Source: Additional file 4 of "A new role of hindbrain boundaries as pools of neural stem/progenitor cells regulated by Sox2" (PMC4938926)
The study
The embryonic hindbrain is divided into repeated segments called rhombomeres, separated by narrow boundaries. The authors use stage 18 chick embryos to ask what kind of cells the boundaries contain and how these cells behave, with immunostaining, live imaging, cell culture and changes in Sox2 activity.

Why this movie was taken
To follow a small number of labelled boundary cells in living tissue. An isolated stage 18 hindbrain, opened along the roof plate, was stained with Hoechst (nuclei, blue), and a few boundary cells were injected with CM-DiI (a lipophilic membrane dye, red). No genetic change or drug is described for this movie. It is a single confocal view; yellow lines and the words "rhombomere" and "boundary" were added by the authors, as was an arrow. No clock or scale bar is visible in the supplied frames. The methods give two imaging regimes, every 30 s for about 2 h or every 250 s for 6-8 h; which applies here is not stated. Which boundary is filmed is also not stated.

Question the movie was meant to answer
What do the labelled cells at the boundary do over time, and do they change position relative to the marked lines?

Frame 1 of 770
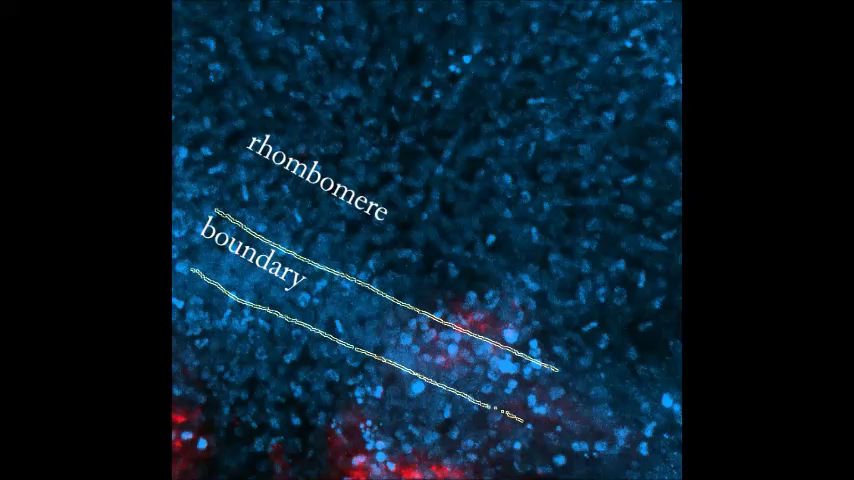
The chick hindbrain at this stage is a pseudostratified neuroepithelium, in which each progenitor normally spans the wall and its nucleus travels between the ventricular and basal surfaces with the cell cycle. Eph/ephrin repulsion and tension along cell contacts help keep neighbouring rhombomeres from mixing, and the narrow boundary between them holds a distinct population. In earlier chick work, boundary cells showed reduced nuclear migration and divided more slowly than rhombomere cells (PMC2656489). With Sox2, a progenitor factor, central to the study, the open question is whether these cells simply form a fence or also act as a progenitor pool that supplies cells to the rhombomeres.

At the start, Hoechst shows densely packed nuclei throughout the tissue. Short, bright bars in the rhombomere are probably metaphase plates, suggesting that progenitors are dividing; one equally clear bar lies inside the boundary, near its opposite edge, so boundary cells may be dividing too. The CM-DiI-labelled cells form a diffuse cluster within the boundary that already extends across its rhombomere-side line, so label beyond that line will not by itself prove migration; individual cells must be seen to cross. Large, bright nuclei crowd this cluster and could be mitotic, dying after injection, or simply better stained. Stronger CM-DiI patches beyond the opposite line may be other labelled cells or spilled dye.

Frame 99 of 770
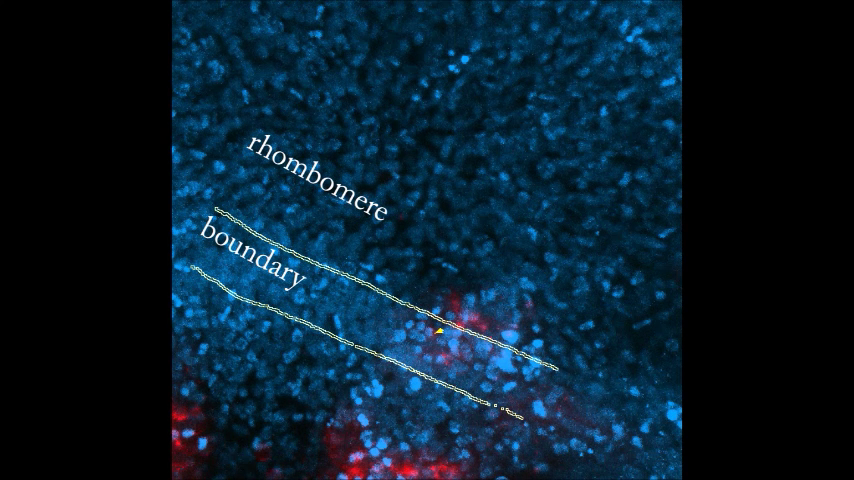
The boundary's labelled cells hold their place over this interval. The CM-DiI cluster still straddles the rhombomere-side line, and I see no cell crossing it; late on, a faint labelled streak appears on the rhombomere side of the cluster, more like a process or cell body coming into the section than a cell that travelled. The authors' arrow now picks out a faintly labelled cell a little over one nuclear diameter inside that line, giving a starting position against which to judge any later movement.

The large bright nuclei in the cluster stay put and keep their rounded or clumped shape. That persistence makes ordinary mitosis less likely for most of them and favours strong Hoechst uptake or damage from injection.

Elsewhere in the boundary, near its opposite edge, the bar-shaped nucleus swings to a more oblique angle and returns without splitting. A metaphase plate can rock like this, so a boundary cell may be in mitosis. In the neighbouring rhombomere, a bar-shaped plate just outside the labelled cluster likewise persists for much of the interval, while a bar farther away dims and loses its shape early without a traceable daughter pair.

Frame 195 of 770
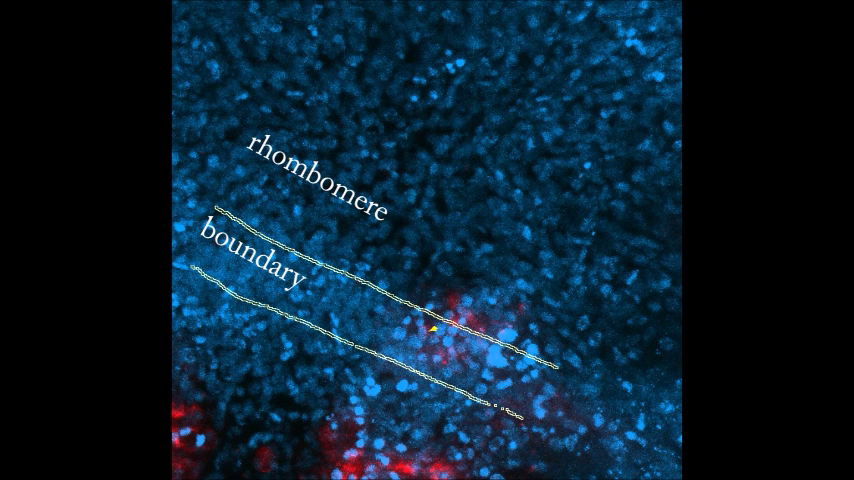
The labelled boundary cells stay in their neighbourhood and show no clear migration. The arrowed cell remains just inside the rhombomere-side line; its small displacement along the boundary matches that of the bright nuclei around it, so the tissue is probably carrying it. The CM-DiI cluster still straddles the line, with no traceable crossing. Retention fits a coherent boundary population, but this short interval cannot say whether these cells leave later.

The adjacent rhombomere looks more dynamic. The bar-like chromatin plate near the labelled cluster lasts for about two-thirds of the interval, then opens into one larger, rounded nucleus with speckled Hoechst texture. No daughter pair appears, so I do not read this as anaphase; a plate may have turned from edge-on to face-on, or a flat interphase nucleus may have tilted. The bar-shaped nucleus inside the boundary keeps its form throughout, also without dividing.

The largest bright bodies in the boundary persist without resolving into daughter pairs, and smaller round bodies lie beside them. This further favours damaged or dying cells over dividing ones, though Hoechst alone cannot settle it.

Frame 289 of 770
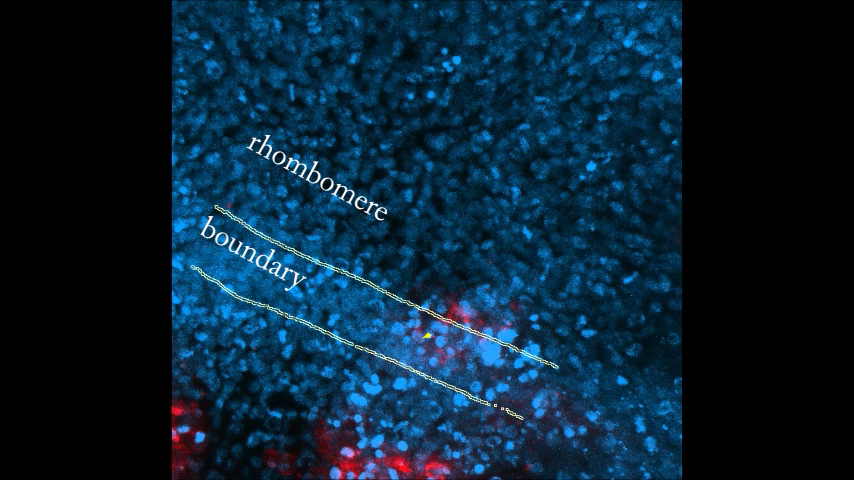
The labelled boundary cells remain at the boundary, and the arrowed cell goes no nearer to the rhombomere. Its marked position instead shifts slightly inward, away from the rhombomere-side line. Most of the shift comes early, after which the cell is nearly still. The large bright nuclei beside it do not move inward with it, so, unlike the previous interval, tissue drift alone may not explain the shift. The cell could be rearranging locally or its nucleus moving within it, though a small refocus or the authors re-placing the arrow could look the same.

By the end, faint CM-DiI rims a rounded nucleus at the arrow tip, as expected of a membrane dye on one cell, with no sign of division. The rest of the cluster still straddles the line, and I can follow no cell across it.

The largest bright bodies persist undivided, further favouring damaged cells over mitotic ones. Rhombomere nuclei change shape and texture, but partly through focus, so I cannot identify a completed division.

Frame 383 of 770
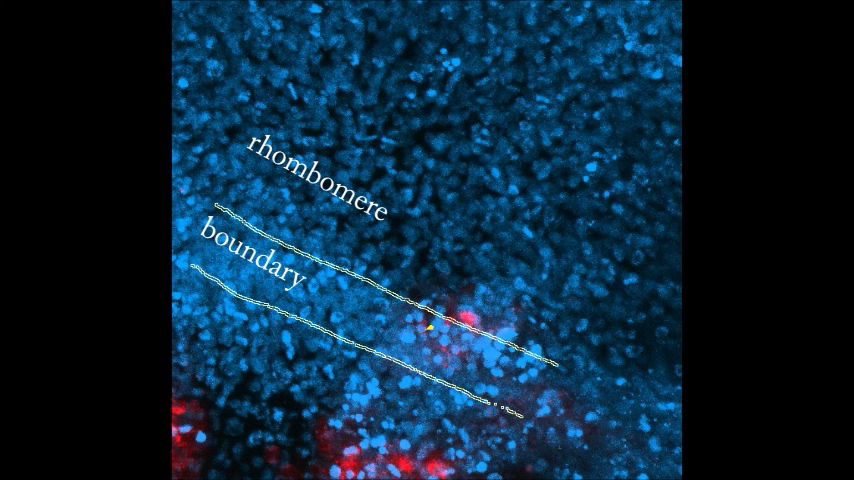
The boundary population still holds together, but some labelled cells may be changing shape or position locally. The arrowed cell's marked position moves back toward the rhombomere-side line by about half a nuclear diameter, wavering before a late step. Nuclei around it inside the boundary shift the same way by a little over half as much, so only part of the movement need be its own. It remains about two nuclear diameters inside, so the earlier inward shift was not a lasting retreat; small back-and-forth movement, refocusing or arrow re-placement could explain both.

Just beyond the line, the strongest CM-DiI signal gathers from an irregular patch into a compact, rounded one, lying closer to the line than before. One labelled cell may be rounding up, either to divide or through damage, or a stained cell body may be entering the optical section. It shows no advance into the rhombomere.

The largest Hoechst-bright mass now resolves into several rounded bodies, probably fragmenting or previously overlapping nuclei. Hoechst brightens across the whole field in this interval, perhaps from continued dye uptake or a slow change in imaging depth, so brightness alone does not show chromatin condensing. In the rhombomere, clear bar-like figures still suggest cells in mitosis.

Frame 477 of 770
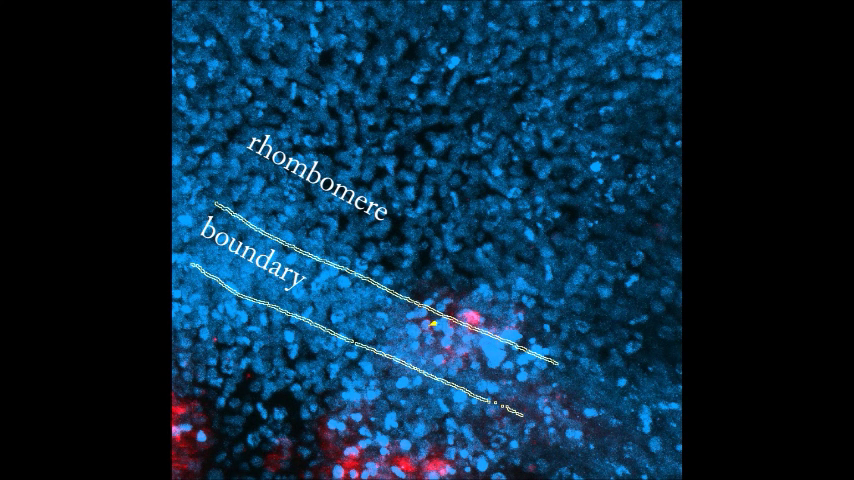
The arrowed boundary cell moves back and forth but makes no exit. Its marked position drifts inward at first, then returns, fastest at the end, finishing nearer the rhombomere-side line and a little farther along the boundary. Nuclei around it shift toward the line by only about a third as much, so most of the movement is local to this cell. A CM-DiI-rimmed nucleus can be followed beside the arrow tip throughout and makes the same return, so the arrow is tracking a real cell or at least its nucleus. The reversal still looks more like local jostling, or a nucleus shifting within its cell, than directed migration.

Just beyond the line, the rounded CM-DiI-labelled cell persists, and more Hoechst signal now overlaps it. Hoechst keeps brightening across the field, but the rise here is larger, so its nucleus may be entering the optical section, or a damaged cell may be taking up more dye. It stays undivided beside the line, so brief mitotic rounding becomes less convincing.

The adjacent Hoechst-bright bodies merge again into one solid, angular mass. With the signal near its display limit, overlapping nuclei or debris would look fused, so fragmentation is a weaker reading. In the rhombomere, a bar-like figure lingers through much of the interval, so an elongated interphase nucleus is also possible.

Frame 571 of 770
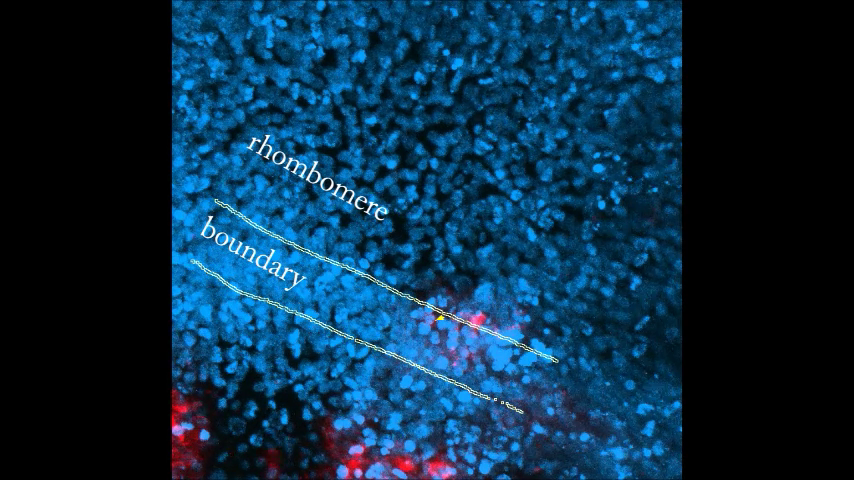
The arrowed boundary cell edges toward the rhombomere but stays inside the boundary. Its marked position drifts along the boundary, then closes on the rhombomere-side line, mostly late, ending less than one nuclear diameter inside, and its CM-DiI-rimmed nucleus advances beside the arrow tip. The line itself shifts slightly toward the rhombomere, ahead of the cell, so redrawing does not explain the approach. Nuclei immediately beside the cell on the boundary side also move outward, some nearly as far, while others stay, so a small group may be shifting together. This could be the start of an exit or another swing of the earlier back-and-forth.

The strongly CM-DiI-labelled cell just beyond the line becomes angular, and during the second half of the interval weaker label begins to reach back across the line into the boundary. It may be extending a process, or its long body may be tilting into the optical section. It neither divides nor advances into the rhombomere.

The large Hoechst-bright mass again shows rounded outlines, supporting overlapping nuclei. Farther away in the rhombomere, a cluster of compact bright bodies and small fragments that has been building up gains another large body, which suggests dying cells or debris.

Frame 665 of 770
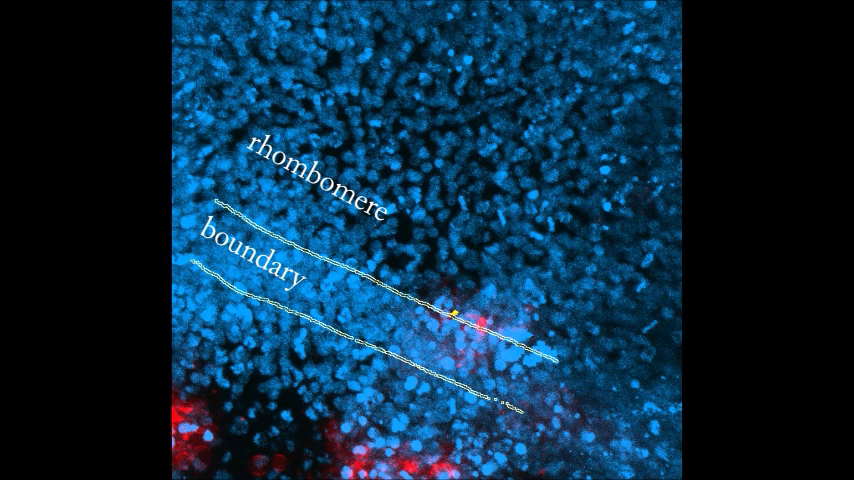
The arrowed boundary cell reaches the rhombomere-side line but has not visibly passed it. Its marked position closes on the line and meets it late in the interval, then stays there without swinging back. The CM-DiI-rimmed nucleus behind the arrow tip can be followed for most of this approach: its outer edge comes to touch the line while its centre stays just inside, after which it blends with neighbouring nuclei. The line stays fixed, but nuclei beside the cell inside the boundary also shift toward it, typically by about a third to a half as much. Local tissue movement therefore supplies part of the approach, and the cell's own movement, or its nucleus shifting within it, the rest. This favours the beginning of an exit over simple jostling, without showing one completed.

The strongly CM-DiI-labelled neighbour does the opposite: it stretches back across the line, then shortens slightly and straddles it, so the cluster is not moving outward together. Beyond the opposite line, rounded CM-DiI-labelled bodies become clearer, making labelled cells likelier there than spilled dye alone.

In the rhombomere, two speckled or ring-like nuclei become narrow bright bars. Their chromatin may be congressing into metaphase plates, or plates already formed may be turning edge-on; neither splits.

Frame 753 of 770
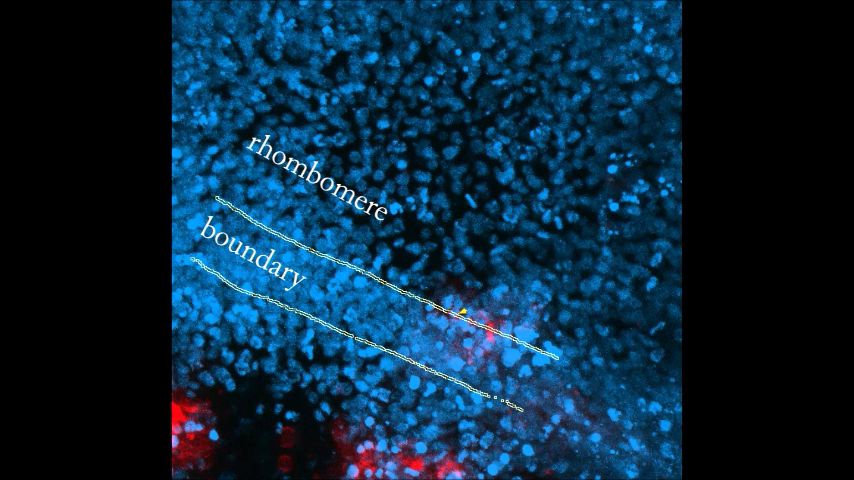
The arrowed cell hovers at the boundary's edge instead of completing a clear exit. Its marked position moves from the line to just beyond it, by less than half a nuclear diameter, then holds that distance while sliding along the boundary. Nearby nuclei on both sides drift the same way and also outward, and the line itself shifts toward the rhombomere, so the tissue carries much of this movement. I can no longer separate the cell's labelled nucleus from its neighbours, so the step past the line rests on the arrow. An exit remains possible, but the cell goes no deeper into the rhombomere and the support for a boundary cell supplying that segment is still limited.

The strongly CM-DiI-labelled neighbour lengthens into a narrow column reaching back into the boundary. It may be extending a process or tilting its long neuroepithelial body into the optical section. Either would let one cell occupy both sides without migrating. Hoechst and CM-DiI both dim, and a nucleus-poor gap widens beyond the opposite line, so a changing optical section is a real possibility.

In the rhombomere, bar-shaped nuclei persist for most of the interval without separating into daughters, and one opens into a ring-like nucleus. They may be cells held in metaphase or flat nuclei seen edge-on. Farther away, the clustered bright fragments persist, which fits dying cells better than mitosis.

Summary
The hindbrain neuroepithelium keeps its rhombomeres separate through cell repulsion and contact tension, while boundary cells may also act as progenitors. The movie holds about 96 distinct time points, each lasting about eight frames. At 250 s apart they would span about 6.6 h, matching the longer regime; at 30 s they would span under an hour. The long regime is therefore likely, but not stated.

At frame 1, the CM-DiI-labelled cluster already straddles the rhombomere-side line, and it still does at frame 753. The cell arrowed from before frame 60 starts a little over one nuclear diameter inside that line, retreats to about two and a half by frame 281, then returns with reversals to under one by 571. The arrow tip meets the line near frame 640 and lies less than half a nuclear diameter beyond it from about 700. The line itself moves about one nuclear diameter toward the rhombomere, so redrawing does not create this approach.

A strongly labelled neighbour is compact and rounded at frame 383, angular at 571, and elongated across the line at 753. The large Hoechst-bright bodies never resolve into clear daughters. Hoechst brightens to about frame 575, then dims while a nucleus-poor gap widens beyond the opposite line; dye uptake or a drifting optical section could contribute and limits fine tracking.

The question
The movie answers this partly. Most labelled boundary cells stay put as a loose cluster. The arrowed cell does change position relative to the marked line. A CM-DiI-rimmed nucleus beside the arrow can be followed to about frame 650, when it touches the line with its centre just inside; after that the small step beyond rests on the arrow. From frame 289 to 665, neighbouring nuclei inside the boundary move outward by roughly 40% as much as the arrow, against much less in the distant rhombomere, so a local shift of tissue explains part, but not all, of the approach. This supports movement of one cell to the boundary's edge, possibly its exit, but not deep entry into the rhombomere. The single optical section, author-placed marks and possible nuclear movement within a cell prevent certainty. I see no division of the arrowed nucleus while it is traceable, and the movie does not show its fate.

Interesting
1. The strongly labelled neighbour elongates back across the line by frame 753. One cell may contact both compartments, or a tilted cell body may have entered the section. The shape change is fairly clear, its cause uncertain. Sparse membrane-GFP labelling with z-stacks would tell a process from tilt.

2. Bar-shaped nuclei last unusually long, and I could follow none to a clear daughter pair. One lies inside the boundary from frame 1 to about 245, roughly 2 h at the longer regime, before broadening; bars in the rhombomere turn into ring-like nuclei (frames 163-217 and 711-739) or arise from them (597-641). They could be plates turning between edge-on and face-on, mitoses delayed by imaging, or flat interphase nuclei. Strong light prolongs mitosis in human cells (PMC10620154), so delay is plausible but unproven. The persistence is clear; mitotic identity is moderately likely. Phospho-histone H3 staining and low-light imaging of a histone reporter, compared with Hoechst-free explants, would test it. Counting bars here cannot test the slower boundary division reported earlier (PMC2656489).

3. Bright fragments build up in the distant rhombomere from about frame 171, spread by 289 and persist to 753, with faint CM-DiI signal near them late. Cells there may be dying, and debris or phagocytes may carry dye; a labelled cell that travelled is possible, but I saw no such journey. Death is moderately likely, the dye link weak. Cleaved caspase-3 and a phagocyte marker, compared with uninjected and Hoechst-free explants, would separate these.

